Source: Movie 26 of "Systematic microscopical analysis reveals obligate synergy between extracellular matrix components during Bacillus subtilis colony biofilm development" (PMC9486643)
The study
The authors use time-lapse confocal imaging to follow colony biofilms of B. subtilis NCIB 3610 and mutants lacking extracellular matrix genes, growing on MSgg agar at 30 °C, and measure how the biomass grows and moves.

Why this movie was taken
It is one of a set, wild type and matrix mutants, filmed just inside the zone where single-layer chains of cells spread over the agar. This strain lacks tapA, whose secreted protein may anchor TasA fibres to the cell exterior. About 20% of founding cells constitutively express GFP (grey to white); the rest are unlabelled and dark, giving contrast. Single panel, 10x objective. In the wild-type companion movie, the colony edge lies to the right. The clock gives biofilm age, 12 h 0 min to 26 h 42 min, about 18 min per distinct frame. Scale bar 100 µm.

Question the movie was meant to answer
Does biomass inside the colony edge move over these hours, and if so in which direction and how does its appearance change?

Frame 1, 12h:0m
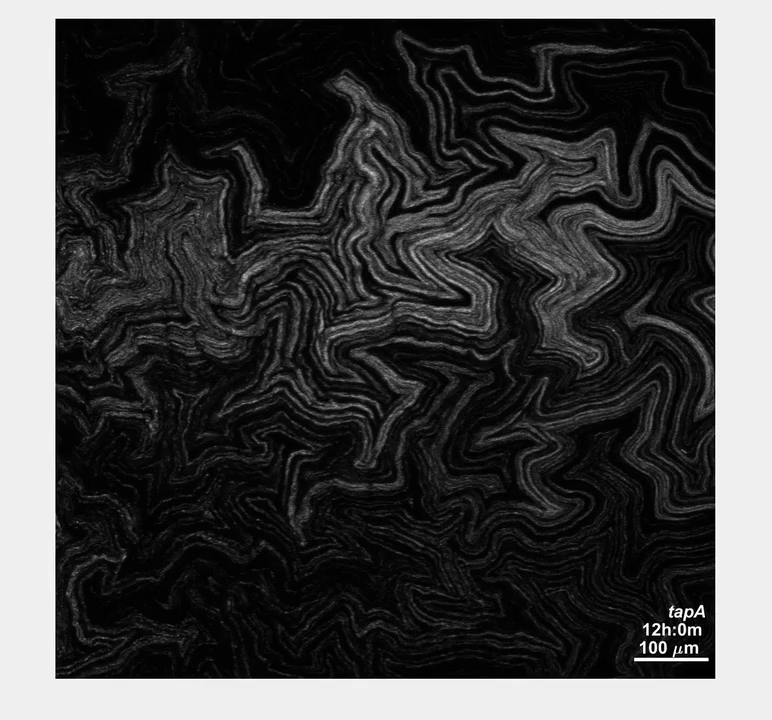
Growing *B. subtilis* cells here stay joined end to end after division, so each founder becomes a long chain that lies side by side with its sisters. In this species, biofilm cells keep septa closed by lowering autolysin activity, and they secrete exopolysaccharide and TasA fibres that bind neighbours together. Without TapA, fibre assembly or anchoring is probably weakened, while exopolysaccharide should still be made. The experiment asks whether cell growth alone can push biomass behind the edge, or whether anchored fibres are needed for it to move and reshape.

At 12 h the mutant still chains well: GFP-expressing lineages form continuous bundles of parallel strands hundreds of micrometres long, interleaved with unlabelled lineages that fill the dark gaps. Chaining therefore does not require TapA. The bundles turn back on themselves in sharp zigzags, and adjacent strands follow the same bends, as expected if every cell elongates along a chain that cannot slide freely and so buckles with its neighbours. That cause is inferred, since one frame shows no motion. Individual strands remain resolvable, which suggests a thin, perhaps single-layer sheet. Labelled lineages are denser across the upper middle, probably reflecting where GFP founders landed; the fainter strands elsewhere could be sparser or slightly out of focus.

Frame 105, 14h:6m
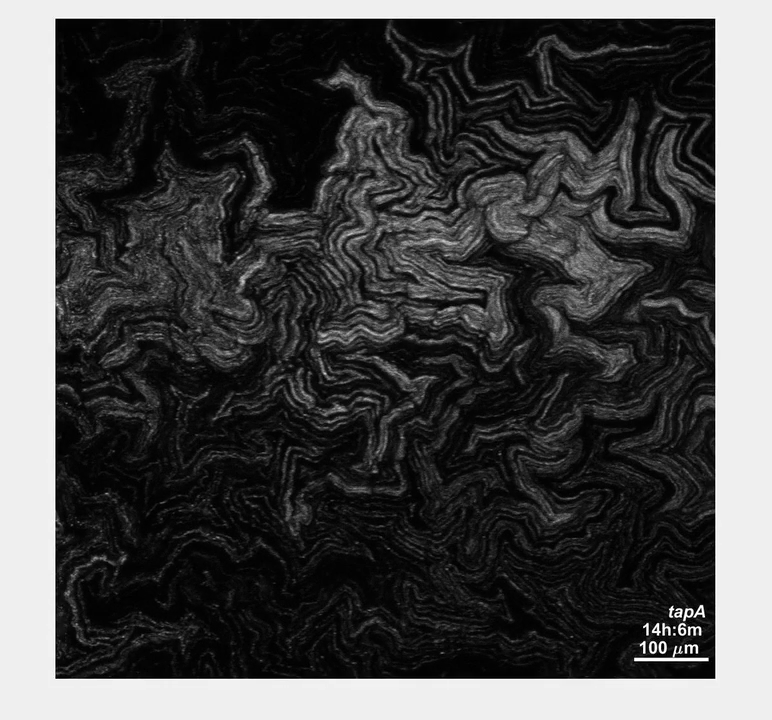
Continued elongation now visibly drives buckling in the *tapA* mutant, supporting the earlier inference. Long, fairly straight bundles acquire secondary wrinkles, and existing bends tighten into narrow hairpins. In the upper right, a large GFP-labelled zigzag pushes its tip about 40-50 µm rightward, toward the colony edge if the orientation matches the wild-type companion. Chains farther left and at lower left hardly move, so this is local deformation, not stage drift, and not yet a uniform outward flow.

Where neighbouring bundles meet near the upper centre-right, a rounded fold develops within the first hour, and its margin cuts across the strands beside it. The sheet is probably piling over itself there, as compressed cells escape upward more easily than sideways. Lower on the same zigzag, the labelled band appears interrupted by 14 h; unlabelled chains may cover it, or it may have left focus. Chains still bend in register, so loss of TapA has not abolished lateral cohesion; exopolysaccharide or simple crowding could maintain it.

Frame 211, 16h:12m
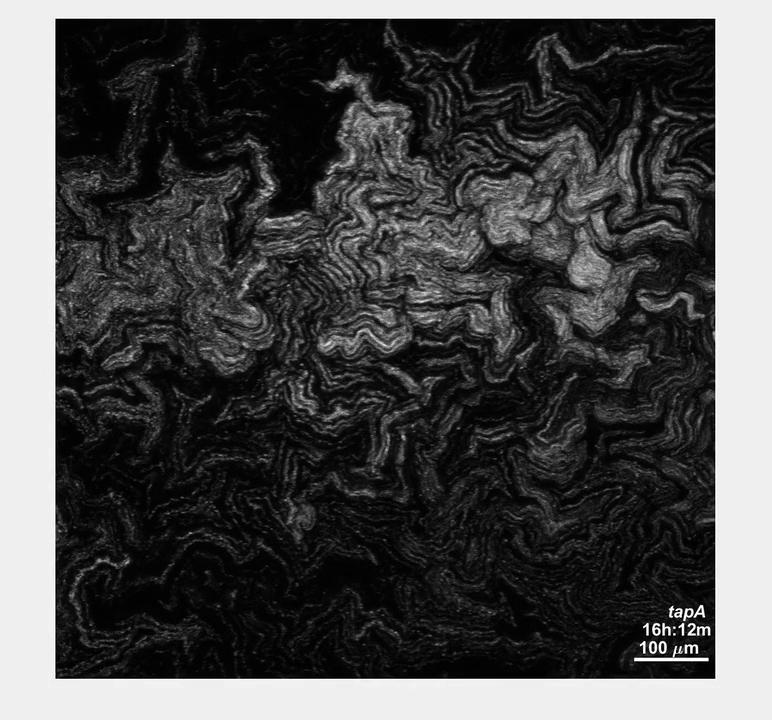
The *tapA* biomass is now giving way by overriding itself more than by pushing outward. The tip of the large zigzag, which had advanced about 40 µm, gains only about 10 µm and draws out into a thin spur. Behind it a patch of chains becomes sharply outlined over the first hour, then rounds into a lobe about 60 µm across whose margin cuts off neighbouring strands. The earlier fold beside it also breaks into several overlapping lobes, supporting the piling-up reading. The new lobe outshines its neighbours, probably because labelled chains are stacked or lifted into focus; whole-field brightness fluctuates too much to measure growth.

Elsewhere, the open U-shaped bundle near the presumed edge narrows and its floor buckles, and a ribbon below it gains bends, so elongation is still compressing the chains. The early stretching has ended: outer biomass no longer runs ahead of inner biomass. Bundles at far left and lower left move only about 5 µm, little more than a shift of a few micrometres shared by the whole field, so sheet-wide flow is not established. Lobes moving as coherent bundles show that considerable cohesion persists without TapA.

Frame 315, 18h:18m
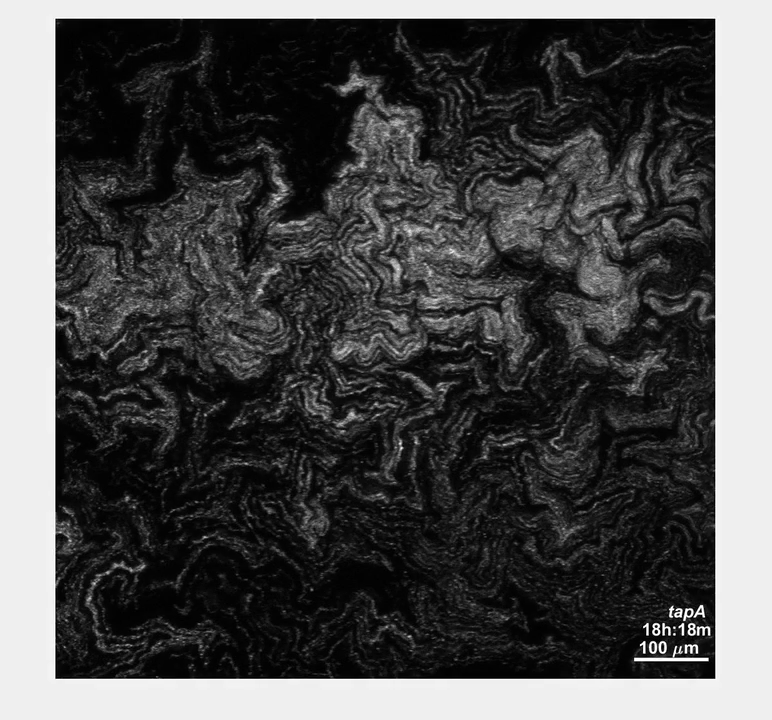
The *tapA* biomass now shifts as a whole for the first time, toward the presumed colony edge. Landmarks that had been nearly still, including the hooked bundle at lower left and the labelled peak on the left, move about 20-22 µm, mostly in the second hour. Bundles nearest the presumed edge move about 15 µm, roughly three quarters as far. Inner biomass is therefore catching up with outer biomass, shortening the sheet along the outward direction by about 0.4% per hour, with almost no change across it. Growth farther inside is probably pushing biomass outward faster than it can clear. The larger, shared part of the shift comes in uneven steps and includes sideways jumps, so much of it could be agar or stage drift; drift alone would not explain the gradient.

Local buckling continues more slowly: the wavy ribbon below the central patch deepens its folds, while the rounded lobe keeps its form and enlarges slightly. No comparable new lobe appears. Strands in the left and central labelled patches look grainier, probably because chains are stacking, though a focus change could contribute. Neighbours stay together, so the mutant still moves as a cohesive mass.

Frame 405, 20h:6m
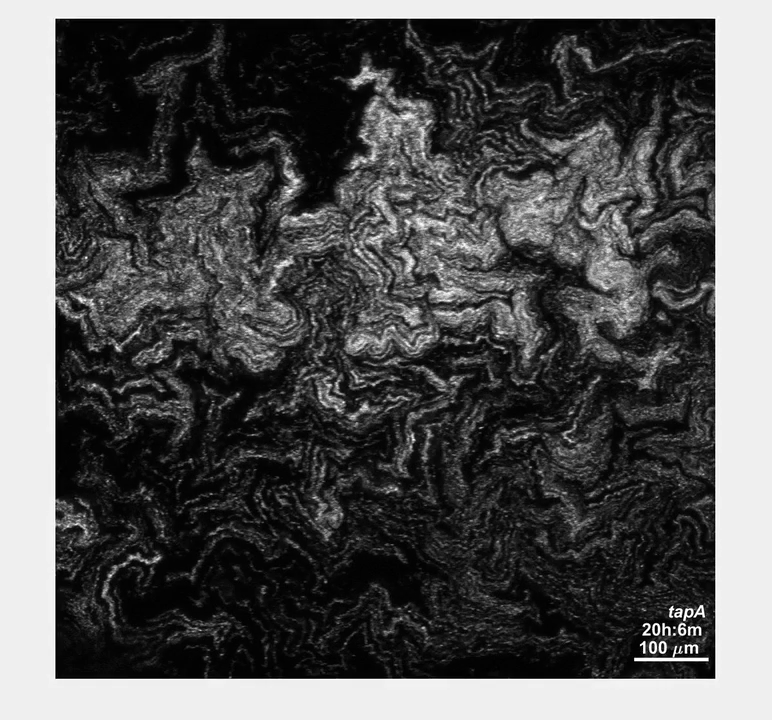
The *tapA* biomass keeps moving toward the presumed colony edge as a coherent mass, but the movement comes as a burst that ends by about 19 h 30 min. Over the interval the hooked bundle at lower left advances about 22 µm, the left labelled peak about 18 µm, and the lobes and peaks near the presumed edge about 14 µm. In one 18-minute step the whole sheet jumps about 6 µm outward and 5 µm toward the top of the field, and afterwards it advances only about 1 µm per step. A jump shared by every landmark in two directions is probably mostly agar or stage drift. The inner-to-outer difference accumulates steadily instead, shortening the sheet by about 0.4% per hour as before, which fits slow compression from growth farther inside.

The bundles keep their neighbours and most of their bends, and local folding has almost stopped, so the mutant still transmits push without TapA, perhaps through exopolysaccharide and chain entanglement. The stacked lobes persist, but their borders blend into the surrounding chains, possibly because adjacent biomass is thickening. The foot of the hooked bundle fades while its arm stays bright; chains there may have left focus or been covered. Field-wide brightness dips and recovers, which does not track growth.

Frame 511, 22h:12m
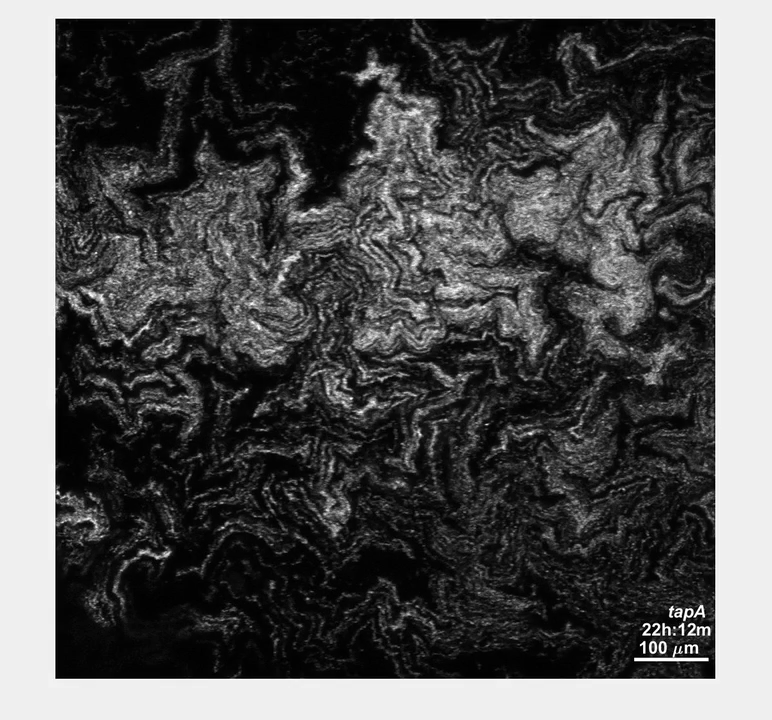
The *tapA* biomass creeps toward the presumed colony edge more slowly and behaves almost like a solid, but its compression has not slowed. The hooked bundle at lower left advances about 15 µm in two hours and the left labelled peak about 11 µm, while the stacked lobes nearer the edge advance about 7 µm. That difference still shortens the sheet by about 0.4% per hour along the outward direction, the same as during the faster shift. What has dropped is the movement shared by all landmarks, which probably contained drift; a similar shared shift toward the top of the field also continues.

Bundles keep their neighbours, zigzags and pleats nearly unchanged, and no new fold or lobe forms. The strain is probably being taken up in existing folds or by upward growth, which one focal plane would miss, and the push may come mainly from biomass farther inside. The order persists without TapA. The foot of the hooked bundle and the strands around that inner corner fade steadily while the labelled cluster just above stays bright; thickening, tilt or lower GFP could explain it. The field-wide signal dims and recovers repeatedly, so it says nothing about growth.

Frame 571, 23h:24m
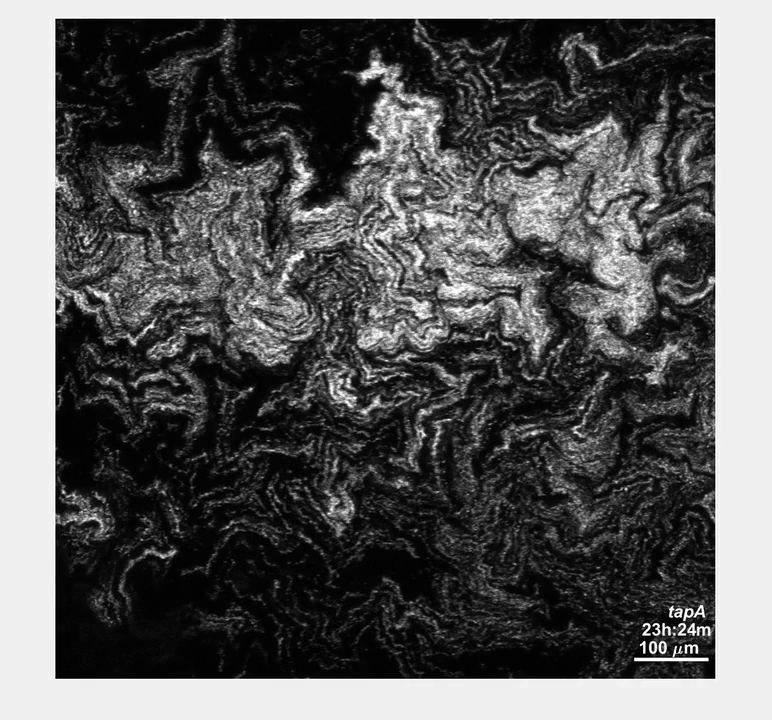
The *tapA* biomass keeps creeping toward the presumed colony edge at a steady slow rate, so outward transport has settled rather than stopped. The hooked bundle at lower left and the left labelled peak advance about 6-8 µm in 72 min, against about 3-4 µm for the peaks and lobes nearer the edge. The shift toward the top of the field has almost ended, so that component was probably drift, whereas the inner-to-outer gradient persists.

That gradient shortens the sheet by only about 0.5% across the field, little enough for existing pleats or slight thickening to absorb, which could explain why no new fold or lobe appears. Growth farther inside probably still supplies the push. Chains keep their neighbours and bends, so without TapA, exopolysaccharide, entanglement or crowding still seems to hold the mass together. The labelled patches end brighter after a midway dip. The *sipW* mutant filmed in the same series also dips and ends brighter, so the swing is probably mostly acquisition, with some focus change because the dip is uneven across the field.

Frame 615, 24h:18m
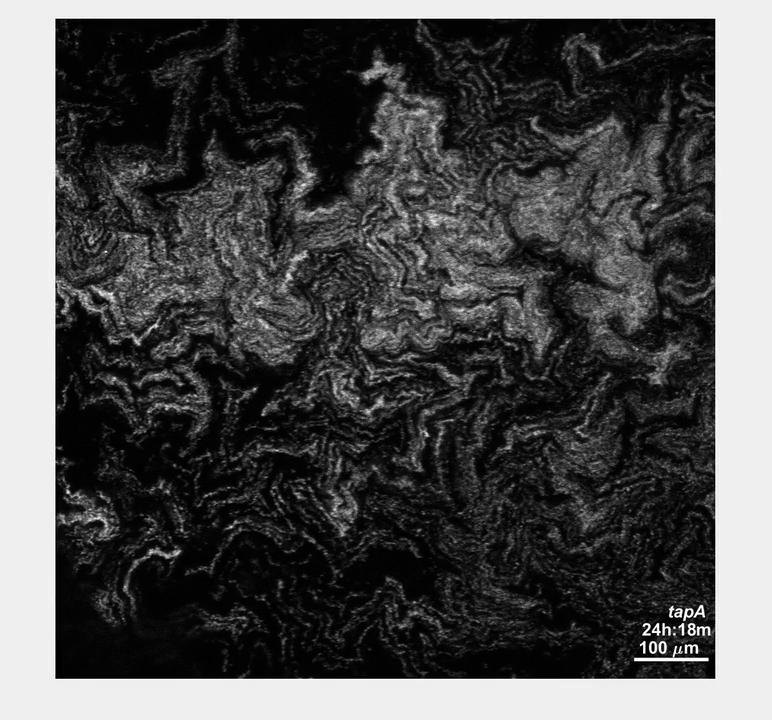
The *tapA* biomass still creeps toward the presumed colony edge at its previous rate, with the inner material moving farther than the outer. Over 54 min the hooked bundle at lower left and the left labelled peak advance about 5-6 µm, while the lobes and peaks nearest the edge advance about 2-3 µm. The sheet therefore keeps shortening along the outward direction by about 0.5% per hour, with no measurable change across it. The gradient supports a slow push from growth farther inside over uniform drift, although local elongation could add to it.

The chains keep their neighbours, pleats and lobe outlines, and no new fold appears. The sheet is probably absorbing this small compression in existing folds or by thickening, which one focal plane cannot show. The labelled lineages dim, recover and dim again, most strongly in the stacked patches near the edge. The *sipW* mutant filmed in the same series dims and recovers at the same clock times, so the swing is mainly an acquisition effect and not cell death or loss of GFP.

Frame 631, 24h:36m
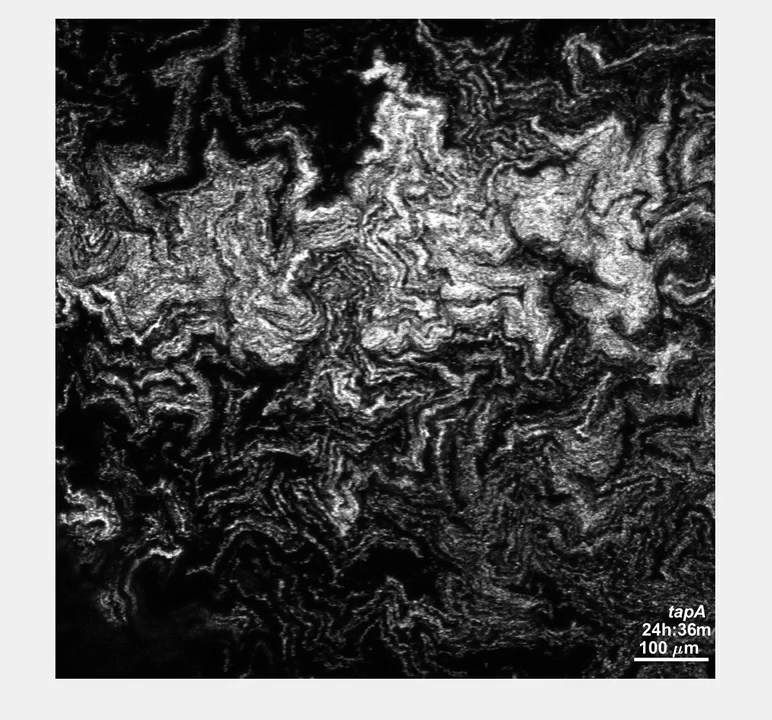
The *tapA* biomass keeps creeping toward the presumed colony edge even within these 18 minutes. The hooked bundle at lower left and the left labelled peak advance about 1-2 µm and the lobes nearest the edge about 0.6 µm, so the inner material still gains on the outer and the sheet keeps shortening at about 0.5% per hour. Every lobe, pleat and zigzag keeps its outline and neighbours: without TapA, the folded sheet transmits the slow push without visible slipping or buckling.

The labelled lineages brighten by about half across the field, while the lower part of the hooked bundle at lower left fades. Constitutive GFP in slowly changing biomass is unlikely to rise this much in 18 minutes, and the *sipW* mutant filmed in the same series brightens by a similar amount at the same time. The gain is therefore mainly an acquisition effect. The opposite change in the hook suggests that this inner corner has also shifted relative to the focal plane. Neither is evidence of growth.

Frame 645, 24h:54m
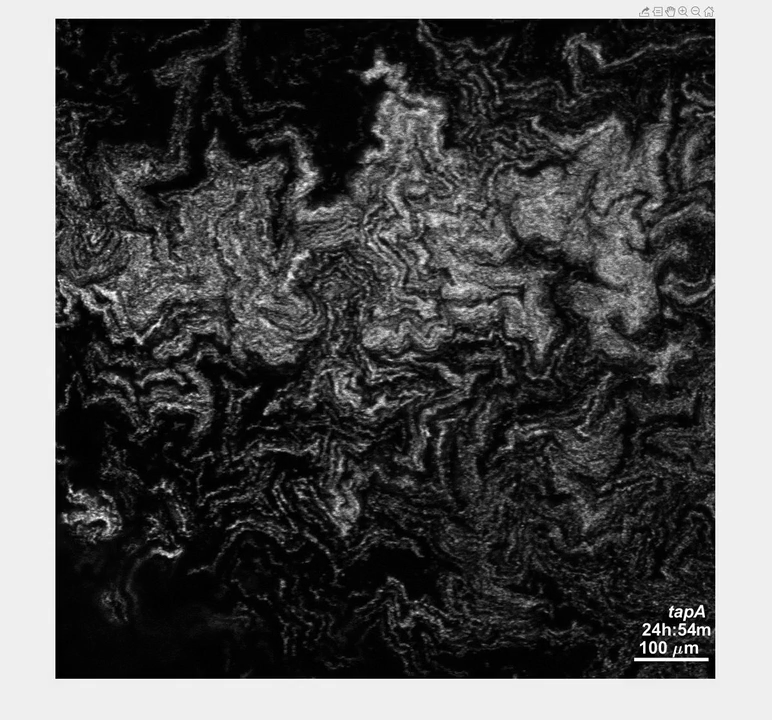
The *tapA* biomass continues its slow outward creep without changing shape. Over 18 minutes the hooked bundle at lower left and the left labelled peak advance about 1-2 µm and the lobes nearest the edge about 0.6 µm, the same rate and gradient as in the previous step. Every lobe, pleat and zigzag keeps its outline and neighbours, so the chains move together, with the inner ones gaining slightly on the outer: very slow creep of a cohesive folded sheet.

The labelled lineages lose most of the brightness they had just gained, without losing their strand pattern. The *sipW* mutant filmed in the same series dims by a similar amount at the same time, so most of this loss is an acquisition effect and not a loss of GFP-expressing cells. The hooked bundle at lower left stays faint. It had already failed to brighten with the rest, so a local loss of focus probably adds to the shared dimming there. At that inner corner the biomass may be thickening or unlabelled chains may be covering the bundle, but one plane cannot distinguish these from surface tilt.

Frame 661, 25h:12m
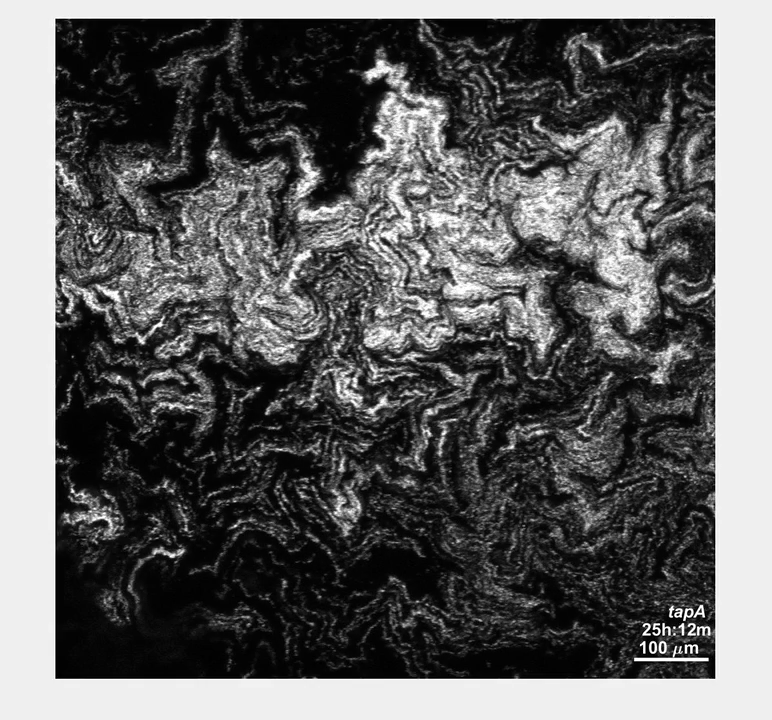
The *tapA* biomass creeps on toward the presumed colony edge and keeps its folded form. The hooked bundle at lower left and the left labelled peak advance about 2.5 µm in 18 minutes and the lobes nearest the edge about 1.5 µm. All landmarks move about 1 µm more than in the previous step, which could be drift, but the inner-to-outer difference is unchanged. The sheet therefore still shortens at about 0.5% per hour, absorbed without visible slipping or new buckling.

The GFP-labelled lineages regain the brightness they had just lost, while individual chains keep the same neighbours. Growth cannot make the signal swing this way, and the *sipW* mutant filmed in the same series brightens by a similar amount at the same time, so the main cause is acquisition. The hooked bundle at lower left gains more than the rest and its curved arm is traceable once more, which argues against progressive burial of the arm and for some wavering of focus there. The foot of the hook and the extreme inner corner remain dim, so their state is still unresolved.

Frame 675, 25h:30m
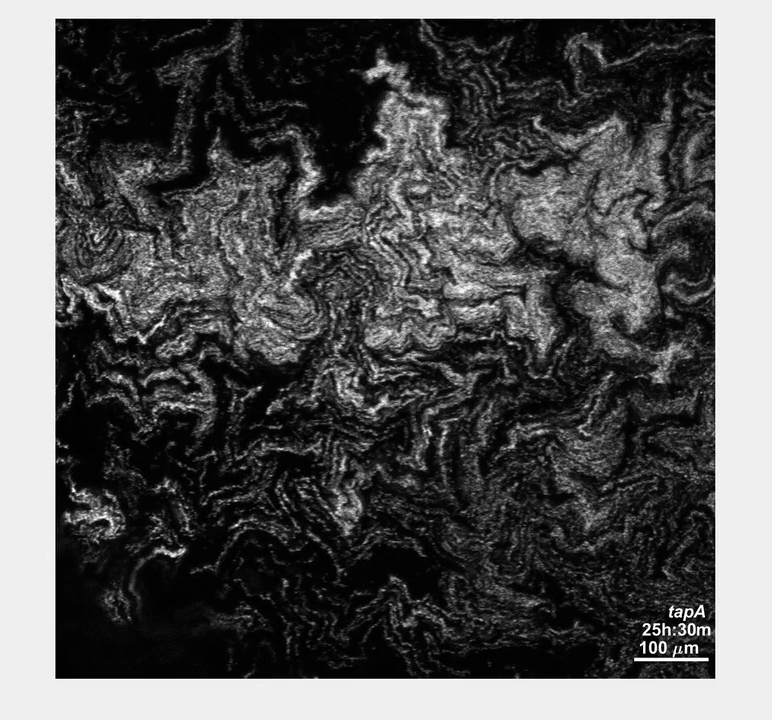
The *tapA* biomass again creeps outward by a small, measurable amount. The hooked bundle at lower left and the left labelled peak advance about 1-2 µm in 18 minutes and the lobes nearest the edge about 0.6 µm, so the extra micrometre of the previous step is gone but the gradient is not. Lobes, pleats and fine zigzags keep their outlines and neighbours, with no new buckling and no chains sliding past one another. A steady gradient beneath a fluctuating shared movement fits slow compression plus drift.

The GFP-labelled lineages dim once more, most clearly in the stacked patches near the presumed edge, yet their strand pattern survives. The *sipW* mutant filmed in the same series dims at the same time, so the swing is mainly an acquisition effect and not a biological loss of GFP. The loss is uneven, however: the small labelled cluster just above the hooked bundle at lower left loses only about half as much as the stacks, so focus on a tilted or uneven surface probably contributes. The hook dims but its arm keeps its outline. Whether the inner corner is also slowly thickening remains unresolved.

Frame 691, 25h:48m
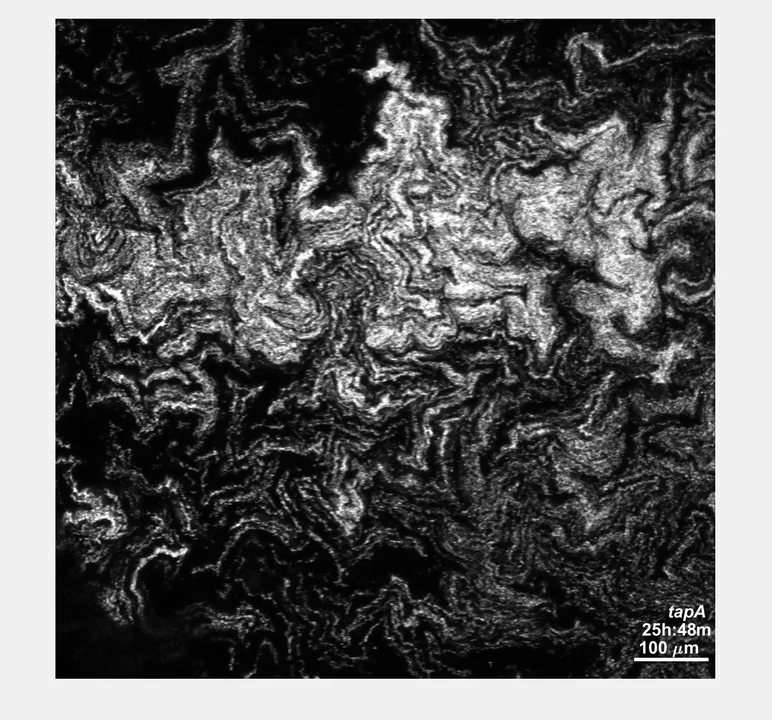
The *tapA* biomass is still moving outward slowly as one folded sheet. The hooked bundle at lower left and the left labelled peak advance about 2 µm in 18 minutes and the lobes nearest the edge about 1 µm, so inner material keeps gaining on outer material. The lobes, pleats and zigzags keep their outlines and neighbours, and the individual strands within them stay in register. No chains slip or buckle visibly.

The GFP-labelled lineages brighten again, reversing the previous loss. The signal has now risen and fallen on alternate 18-minute frames since 24 h 18 min. Stable GFP in slowly growing cells could not cycle that way, and the *sipW* mutant filmed in the same series alternates in step, so the alternation comes from acquisition and says nothing about growth or matrix. The hooked bundle at lower left brightens more than the stacks, and its curved arm is well traceable. Unlabelled chains have therefore not lastingly buried the arm, but its foot and the extreme inner corner stay dark, so thickening there remains untested.

